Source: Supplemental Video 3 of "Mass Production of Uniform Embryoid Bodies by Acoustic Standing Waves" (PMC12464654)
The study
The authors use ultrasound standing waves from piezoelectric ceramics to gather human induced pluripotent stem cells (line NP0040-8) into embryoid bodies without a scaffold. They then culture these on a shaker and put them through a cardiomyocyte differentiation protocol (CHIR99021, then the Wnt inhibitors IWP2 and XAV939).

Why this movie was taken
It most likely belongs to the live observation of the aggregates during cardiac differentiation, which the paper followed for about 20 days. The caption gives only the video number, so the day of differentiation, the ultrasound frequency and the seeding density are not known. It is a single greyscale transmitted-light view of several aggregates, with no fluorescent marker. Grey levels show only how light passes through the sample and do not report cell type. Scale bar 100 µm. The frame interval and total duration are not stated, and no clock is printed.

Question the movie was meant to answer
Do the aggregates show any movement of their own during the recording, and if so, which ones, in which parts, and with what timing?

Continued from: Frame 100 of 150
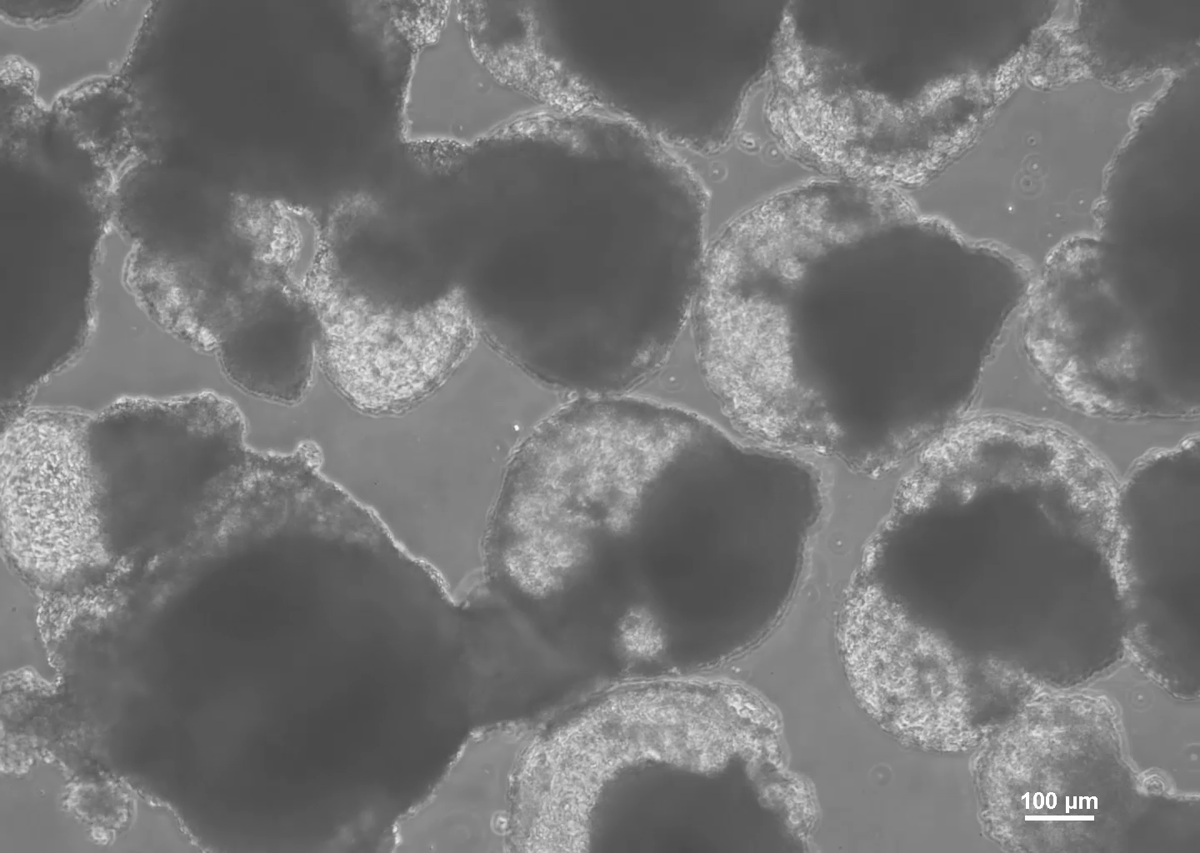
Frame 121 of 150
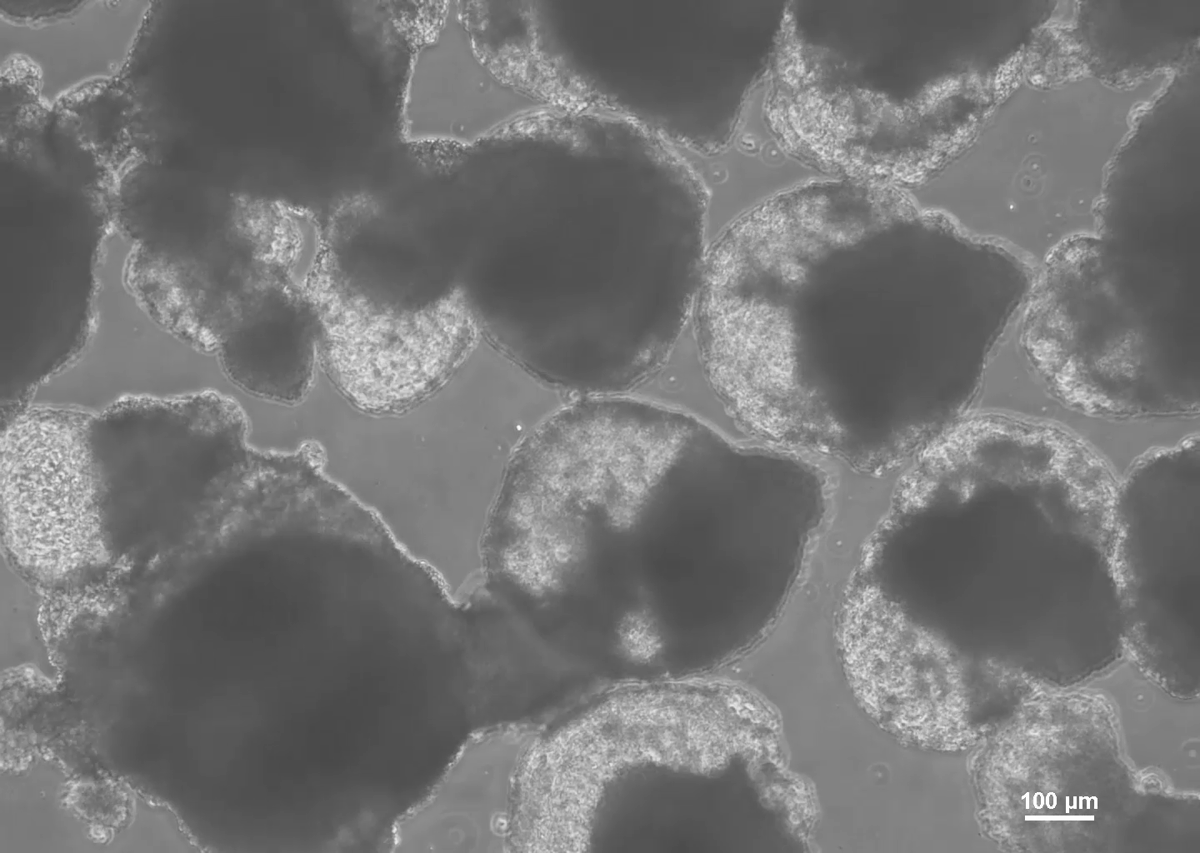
The large mass passes through relaxation and rest and is contracted again at frame 121: it re-extends by about 107, stays long, then shortens from ragged flank (115) to upper flank (117) to notch (118). The order and the 20-frame spacing hold for a sixth time, as expected of one leading site, and the notch returns close to its frame 100 position.

The central aggregate relaxes around frames 104–110, its inlet projecting again and its far border moving back about 5 µm. It then stays relaxed through the large mass's contraction at 118. The same pull on the bridge therefore meets a contracted partner at frame 100 and a relaxed one at 121, which strengthens the case for separately timed contraction over simple pulling.

The crescent-bearing aggregate above holds its shortened shape to about 107 and releases by about 115, settling a few micrometres from where it began. That slow recovery makes its event a contraction more likely than a jolt. Elsewhere the far lower aggregate contracts near 104, and two far upper ones and the corner lobe near 107, so several regions are active within a few frames without moving together.

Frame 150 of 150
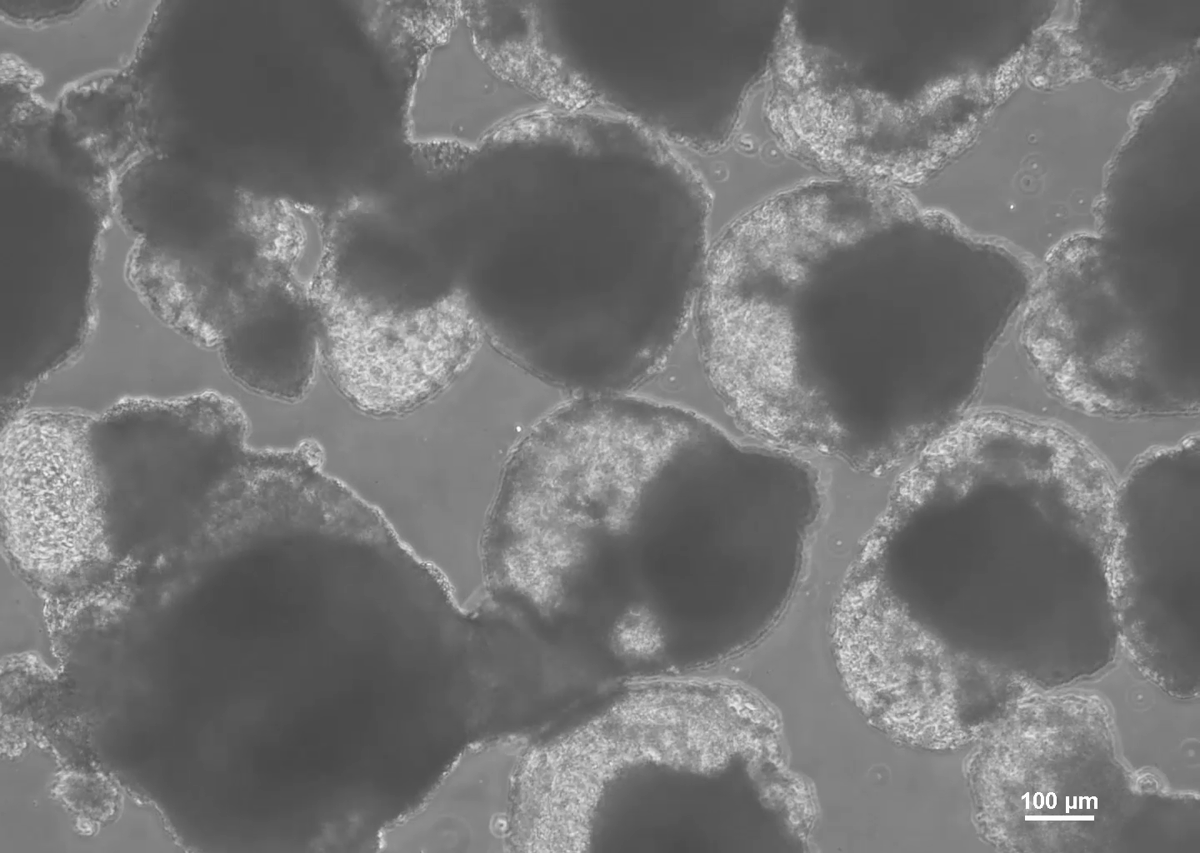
The large mass beats once more and the central aggregate contracts again on its own timing, so the pair contains at least two contractile regions. The mass shortens from ragged flank (135) to notch (138), the seventh time in that order, and by 150 has relaxed to its advanced position. Its resting notch lies about 13 µm from where it rested at frame 30, a slow creep beneath the beats.

The central dense inlet withdraws from about 141 and remains withdrawn at 150, with the far border drawn in by about 7 µm. Its onsets at 46, 94 and 141 are 47–48 frames apart and fall 8, 16 and 3 frames after the large mass's notch retreats. A slow local pacemaker explains this better than excitation crossing the bridge on every second beat.

The other aggregates also fire separately: the corner lobe near 130, the tissue beneath the central aggregate at 134, the far lower aggregate near 143, and the upper fused aggregate from 146, displaced about 8 µm. The crescent-bearing one stays nearly still after its single event. Only calcium or voltage recording could confirm cardiac origin.

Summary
These iPSC aggregates behave as many small, separately paced contractile tissues, probably because clusters of immature cardiomyocytes in each fire spontaneously and pull on elastic, passive tissue. The large mass beats every 20 frames. Each beat seen from its start begins at the ragged flank (15, 35, 55, 75, 95, 115, 135), reaches the upper flank two frames later and the notch three frames later. The notch retreats about 20 µm in 2–3 frames, stays back a few frames, then advances over about 6. The outlined area falls by about 1% during the retreat, so retreat is contraction and the advanced position is rest; the recording opens late in a contraction.

The central aggregate contracts more slowly, from 46, 94 and 141, for about 11 frames each time. Nearly every neighbour also moves, on its own timing. The large mass and central aggregate keep their overall form, with a creep of roughly 13 µm at the resting notch.

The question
Largely answered. Approximate onset spacings, in frames, are: large mass 20; upper fused aggregate's neck 19 (11, 30, 49, 68, 88, 107, 126, 146), with larger jerks near 17, 59, 103 and 147; central aggregate 47–48; the one beneath it 43–44 (3, 46, 90, 134); far lower aggregate 38 (28, 66, 104, 143), with jerks near 9, 50, 90 and 131 shared with its edge neighbour; far lower corner lobe 23; far upper lobe 34; its neighbour at the top edge 31; the aggregate at the far edge 28; the one at the near edge 17–18. The crescent-bearing aggregate above the central one moves only once, at 98–115. Movements are roughly 3–20 µm. Different rhythms in touching tissues, and one neighbour quiet for 97 frames, exclude stage or shaker motion as the main cause. Without a clock, beats per minute cannot be given, and without calcium, voltage or marker data, cardiac identity remains an inference.

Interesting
1. Contact does not bring synchrony. The central aggregate's onsets fall 8, 16 and 3 frames after the large mass's notch retreats, while those beats stay on time, so force crosses the bridge but excitation probably does not. In other work, fused cardiac-myocyte spheroids synchronised electrically within 7 hours, whereas a block of fibroblasts delayed or stopped conduction (PMC5929561); non-muscle surface or bridge tissue could insulate here. The timing is clear, the cause uncertain. Test with voltage imaging across the bridge, connexin-43 staining and cutting the bridge.

2. The large mass has one leading site. The same three-frame order from ragged flank to notch in seven beats suggests a fixed pacemaker near that flank and a travelling excitation; mechanical delay remains possible. Good confidence in the order. Test with calcium imaging and local pacing or ablation.

3. The lobe at the far lower corner moves 45–50 µm over the recording, mostly in steps after its beats, about 23 frames apart. Tracked points shift by similar amounts, so it is being displaced more than swollen. Repeated contraction may ratchet it along its neighbour or the dish. Moderate confidence. Test by blocking contraction with a myosin inhibitor.

